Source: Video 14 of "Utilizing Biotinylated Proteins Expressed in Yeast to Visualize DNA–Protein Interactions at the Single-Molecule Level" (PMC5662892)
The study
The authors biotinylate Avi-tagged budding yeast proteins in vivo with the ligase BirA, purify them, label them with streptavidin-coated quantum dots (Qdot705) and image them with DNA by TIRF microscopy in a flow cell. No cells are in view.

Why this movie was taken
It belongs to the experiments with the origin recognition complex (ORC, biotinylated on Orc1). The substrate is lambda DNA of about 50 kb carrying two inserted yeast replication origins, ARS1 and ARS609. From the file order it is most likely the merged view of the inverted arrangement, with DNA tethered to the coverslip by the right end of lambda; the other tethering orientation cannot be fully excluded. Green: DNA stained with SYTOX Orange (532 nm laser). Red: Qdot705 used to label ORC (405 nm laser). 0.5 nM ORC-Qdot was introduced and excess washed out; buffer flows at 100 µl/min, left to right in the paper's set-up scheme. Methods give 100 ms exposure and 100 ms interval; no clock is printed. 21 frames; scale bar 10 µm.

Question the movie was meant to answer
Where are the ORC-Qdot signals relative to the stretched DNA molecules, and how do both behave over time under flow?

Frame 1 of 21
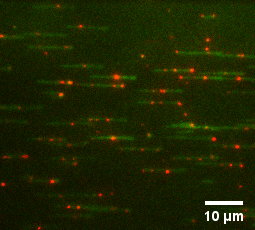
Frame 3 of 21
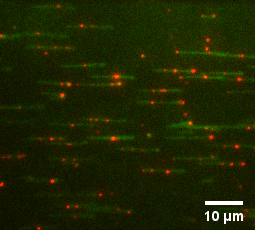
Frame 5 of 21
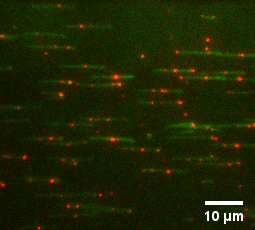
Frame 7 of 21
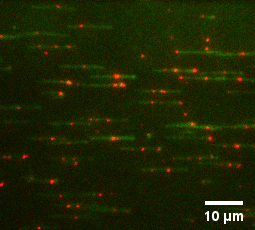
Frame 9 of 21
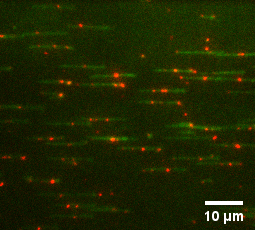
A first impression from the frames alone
One ORC moves towards a static neighbour along the tensed part of the DNA. Per the notes, this complex advances about 1.1 µm downstream, mostly after frame 15, while the next ORC stays put and the outer two drift slightly upstream. The gap shrinks from about 2.7 to 1.7 µm. Stretching of tethered DNA moves outer complexes more than inner ones, so it cannot give this pattern. Sliding is the likeliest inference, either diffusion or diffusion biased by flow drag on the Qdot. The late onset could mean release from a weak site followed by one-dimensional search. Two faint Qdots blinking in turn, or an unseen second DNA, could mimic it.

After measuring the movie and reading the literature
A DNA-bound ORC complex slides downstream
One dim quantum-dot-labelled origin recognition complex (1 of about 160 tracked dots in three recordings) glides about 1 µm (roughly 4 kb) along a flow-stretched DNA, mostly in the last seven frames, towards a stationary neighbour, as published work on this protein would lead one to expect.

What cannot be shown comes first. There is one event, no flow-off or salt control, no printed clock and no second case: 0 of 2 independent ORC movies (7 and 10) gave a clear slide. The test for a switch from pause to run missed significance (p = 0.066). So the motion is seen; its cause is not tested.

The first reader's observation holds. The molecule is the faint DNA at y≈149, below the cluster at (112,138). After I examined the wrong DNA, a census found this one without being told where to look: the only shift near 3 px among 98 tracks, field SD 0.5 px. Of its four dots, only the most upstream moves: 0.96-1.12 µm downstream, while the gap to its neighbour falls from 2.71 to 1.60 µm. The raw Qdot movie, the same acquisition, shows the same slanted line. The late onset is less clean than reported: the dot already creeps in frames 1-14, and frame 15 is a dim, backward fit that sharpens the apparent start.

Artefacts fit poorly. One moving emitter fits frames 15-21 (chi2 111 for 105 points), two fixed emitters badly (208). The tether edge stays put, the free end retracts slightly and drift is below 0.1 px. The neighbour fluctuates with the next complex, so it is probably not glued to the glass. An unstained fragment cannot be excluded.

The best reading is that this one complex slid along DNA. On the paper's length scale, and if tethering is inverted, it went from about 4-5 to about 9 kb from the tether; the static dots lie near 16 and 28 kb, close to the ARS609 and ARS1 peaks. The pace looks fast for the published ORC diffusion constant of about 1 kb2/s, so flow drag may have helped; but counted from frame 14, and chosen from about 160 tracks, plain diffusion is not excluded.

Gap changes of 3-3.6 px in 4 of 29 pairs of Video10 were judged tracker hops from kymographs.

The source paper averages 61 frames, measures positions by hand, says nothing about motion and plots static histograms. Later work reports the phenomenon: yeast ORC diffuses on DNA, is held at origins, and can show both behaviours (PMC7998030); displaced ORC can be pushed by flow (PMC8961423). The event is real, unreported by its source, and a single ordinary case of known behaviour.

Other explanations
1) Two fixed Qdots alternating: 208 v 111; <3%. Three or more blinking fixed dots was not fitted, but needs a row of them switching in order; about 2%. A dot that brightens in place does exist on another DNA (x≈103, y≈84) and does not move.
2) Stretching or recoil of the DNA: tether edge fixed, B flat, free end slightly retracting, so A moves the wrong way for recoil; <3%.
3) Neighbour B pinned to the glass with slack upstream: B's fluctuations correlate with C's (x 0.57, y 0.67), so B rides with free DNA. Against my reading: A-B correlation is weak (x 0.11, y 0.31), though both lie near the tether where motion is close to fit error; about 4%.
4) Unseen second DNA, unstained fragment or loop near the tether: only one DNA line is visible, which cannot exclude it; about 6%.
5) Qdot dragged over the glass along the same line: y stays within SD 0.21 px of its mean; about 3%.
6) Within sliding: unbiased diffusion, flow-biased diffusion, or release from a weak site cannot be separated from one track. The mover need not be one intact ORC, since one Qdot can carry several proteins.

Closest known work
Nearest: PMC7998030 (Sanchez 2021; opened, passages read): yeast ORC diffuses along DNA, D about 0.06 (slow or static) and 0.97 kb2/s (fast), is held at origins, and some molecules show both behaviours. Different: optical trap, organic dye on Orc3, DNA at 2 pN, no flow-stretched single tether.
PMC8961423 (Scherr 2022; opened, passages read): some ORC displaced by RNA polymerase is pushed by flow back to the origin and rebinds. Different: starts after polymerase displacement.
PMC10593741 (abstract in search only): ORC diffuses unless halted by origin sequences.
Duzdevich 2015 was cited by these but not found in the open set, so not opened.
Left as new: nothing in kind; only that this 2017 Qdot data set contains one such event that its paper did not report.

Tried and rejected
First molecule examined (y=84) was the wrong one. Gap-change census: of 39 pairs in Video13 the mover accounts for the two largest changes (-4.5 and -3.9 px; robust SD 0.55); the next (-1.8 to +2.2 px) involve dots towards the free end that swing with the DNA. In Video10, 4 of 29 pairs reached +2.9 to +3.6 px; by eye, kymographs show fixed dots with a tracker hopping between close emitters, not a slanted line. These were judged from kymographs, not refitted. Video7: largest of 15 pairs 1.8 px, no slanted line. Global drift and tether motion rejected. A significant pause-to-run switch was tested and not established. Contact with the neighbour not seen.

